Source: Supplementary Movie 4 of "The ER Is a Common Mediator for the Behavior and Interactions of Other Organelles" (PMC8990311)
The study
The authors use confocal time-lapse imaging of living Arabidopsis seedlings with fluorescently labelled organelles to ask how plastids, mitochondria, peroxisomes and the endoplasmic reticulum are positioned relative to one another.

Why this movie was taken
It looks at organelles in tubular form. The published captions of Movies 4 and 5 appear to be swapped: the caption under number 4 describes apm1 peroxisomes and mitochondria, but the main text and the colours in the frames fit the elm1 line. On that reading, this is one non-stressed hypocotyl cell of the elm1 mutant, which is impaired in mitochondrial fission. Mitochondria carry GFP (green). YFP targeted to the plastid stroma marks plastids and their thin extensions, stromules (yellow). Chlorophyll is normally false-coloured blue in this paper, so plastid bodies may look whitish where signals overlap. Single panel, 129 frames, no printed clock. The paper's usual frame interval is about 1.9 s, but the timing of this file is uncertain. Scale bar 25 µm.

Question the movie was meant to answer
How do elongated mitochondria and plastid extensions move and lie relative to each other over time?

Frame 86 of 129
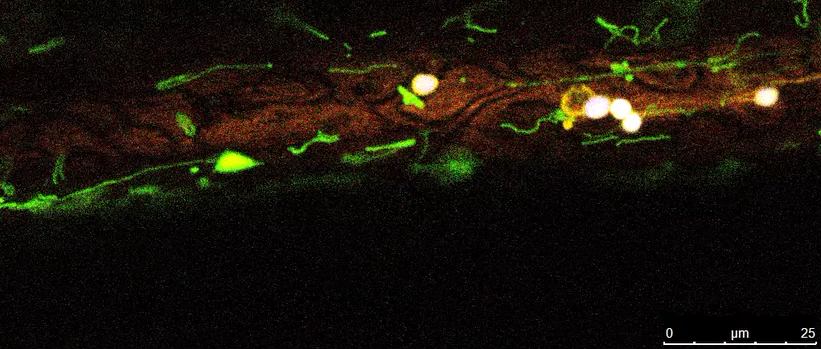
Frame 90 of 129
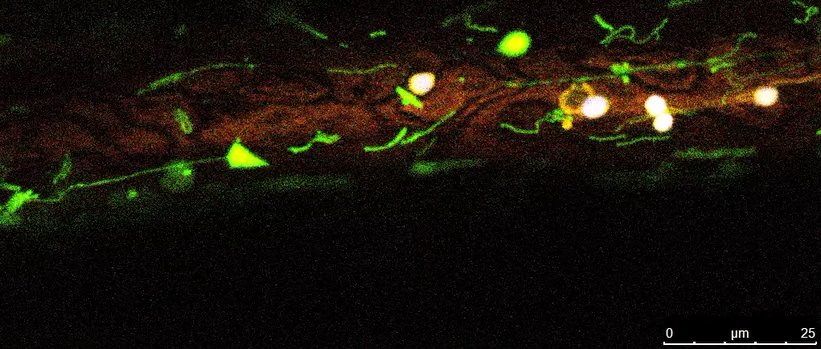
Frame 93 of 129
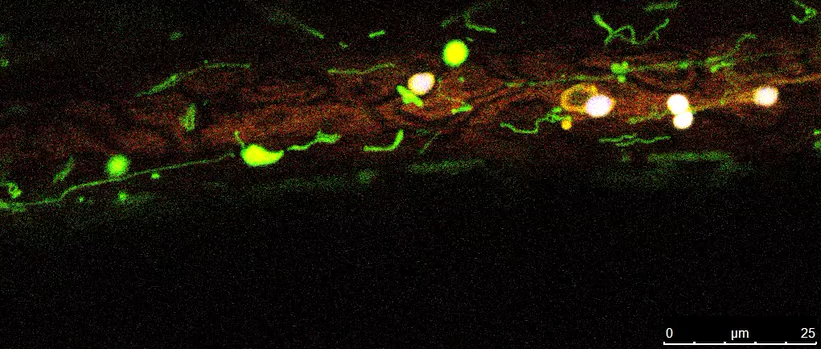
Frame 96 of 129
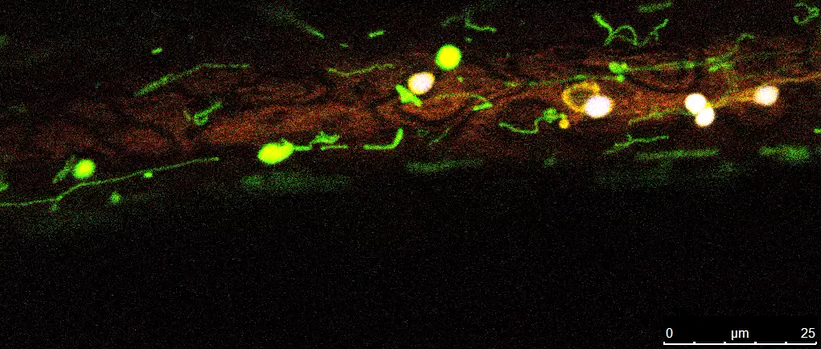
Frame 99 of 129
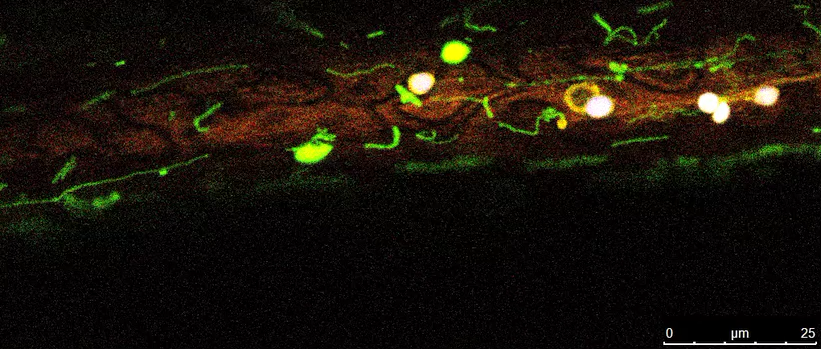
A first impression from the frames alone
A plastid pair closes on another plastid along a shortening YFP-positive strand, then pivots on a short bridge. Seen: the pair leaves the stromule-bearing plastid, and a strand between it and the next plastid becomes continuous and brighter as the gap falls from about 10 µm (frame 93) to about 2 µm (about frame 110). The pair then slows, pivots beside its neighbour and stays linked to the end. Approach along a strand that shortens and thickens looks like reeling-in. Inference: stromule retraction may help cluster plastids; alternatively myosin drives the pair along a track that the stromule also follows. Known: plastids whose stromules touch did not exchange protein in photoconversion work (PMC4719081), so the bridge need not be shared stroma.

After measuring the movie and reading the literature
Plastid pair travels along a pre-existing strand
In one event, two touching plastids in a plant cell moved towards a third along a faint glowing strand and stopped beside it, but the strand was there before they set off and still there behind them, so the film gives no good evidence that they were reeled in.

What decides this claim, cutting the strand or blocking or labelling actin and ER, cannot be done on a film. The film can ask whether the strand behaves like a line being reeled in. In this one event it mostly does not.

The approach is real. A touching pair of plastids leaves the stromule-bearing plastid at about frame 86; its gap to the right-hand plastid falls from 19 µm to 2.1 µm by frame 110. It nearly stalls in frames 99-105, then pivots by about 110° while staying 1.5-2.5 µm away.

A reeled line should be used up and thicken. Instead a red-weighted ridge lies along the route before departure (excess 43-52, frames 53-85), and a ridge at the same height lies behind the pair afterwards (57-64, frames 107-129). It is not strictly unchanged, and a mitochondrion lies nearby, but it has not been consumed. Width at a fixed point is flat, and the right plastid does not shift.

Brightness is mixed. Beside the right plastid, red signal at a fixed point rises from 149 (frame 78) to 198 (86) to 238 (104). The rise begins before the pair leaves, but continues through the approach, which partly suits the reader. The larger rise between the bodies comes from sampling nearer the beak and between saturated plastids.

The same pair moved faster on two earlier trips, leftwards at 1.13 and rightwards at 3.06 µm/s, against 0.61 µm/s here (1.9 s interval assumed). So it can move without this bridge. A faint line accompanied the rightward trip too and was weaker behind the pair than ahead of it, close to noise. That counts against a simple track and for a stromule of the pair's own leading it. I therefore put a pre-existing lane at about 65%, the pair's own leading stromule at 18% and reeling by the neighbour at 10%.

Movement of plastids along the line of a stromule, including pulling by retraction, is published (PMC5815851); ER-linked pulling of stromules is too (PMC10726010). The authors describe small chloroplasts carried by the stream and do not report or mark this event. None of the three other stroma- or envelope-labelled movies opened shows a comparable approach. What the strand is, what drives the pair, and whether the final pivot is a tether remain untested. One event with ordinary explanations: low interest.

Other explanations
1. Pair led by its own stromule (published kind of movement, PMC5815851): about 18%. For: a faint line lies ahead of the pair on the earlier rightward trip and is weaker behind it. Against: in frames 8-15 the pair moves away from the side on which the line lies; in the reported event a ridge remains behind it.
2. Reeling-in by a stromule of the right plastid: about 10%. For: movement along the strand, beak brightening, lasting proximity. Against: ridge persists behind the pair, no widening, brightening starts at about frame 80 before departure, right plastid not displaced (an anchored plastid would hide that).
3. Saturation/halo artefact for the whole bridge: about 4%; it does contribute to the late bright bridge over a 1.5-2.5 µm gap. Against: ridge measured with the pair over 5 µm away.
4. Mitochondria making up the strand: about 3%. They lie along parts of it, but the ridge excess is red over green.

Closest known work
Nearest, opened as passages: PMC5815851 (Kumar 2018). Same: plastids moving along the line of a stromule, at steady state too; stromule retraction pulls a chloroplast to a nucleus. Differs: there the mover's own stromule leads; here the strand's owner is unknown and it persists behind, and the stop is at another plastid. What is left as new is only the plastid-to-plastid setting, and here n = 1 with no mechanism shown.
PMC10726010 (opened as passages): ER contacts pull stromules and affect plastid relocation; an alternative driver.
PMC4719081 (opened as passages): no stromal exchange between plastids with interacting stromules; beaked plastids are a normal phase of stromule retraction.
PMC5498514: abstract opening seen only.

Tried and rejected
Midpoint brightness against gap: confounded, replaced by fixed-position measures. Automatic path for the earlier trip followed mitochondria and was discarded; a hand-set line with a shifted null was used, but even there a moving bright dot and a mitochondrion contaminate x552-612, and the null reaches 23 where other bodies cross. The reader's control (approaches with no strand) is not cleanly testable, because a faint line also accompanies the earlier rightward trip. Line to the upper right of the right plastid (excess 71-88 in frames 30-129) was first read as the same strand continuing; it may equally be that plastid's own stromule, so it is not used. Body positions in other movies merge neighbours and give only qualitative statements. No splice or repeat: frame differences are 10.3-11.9 throughout.

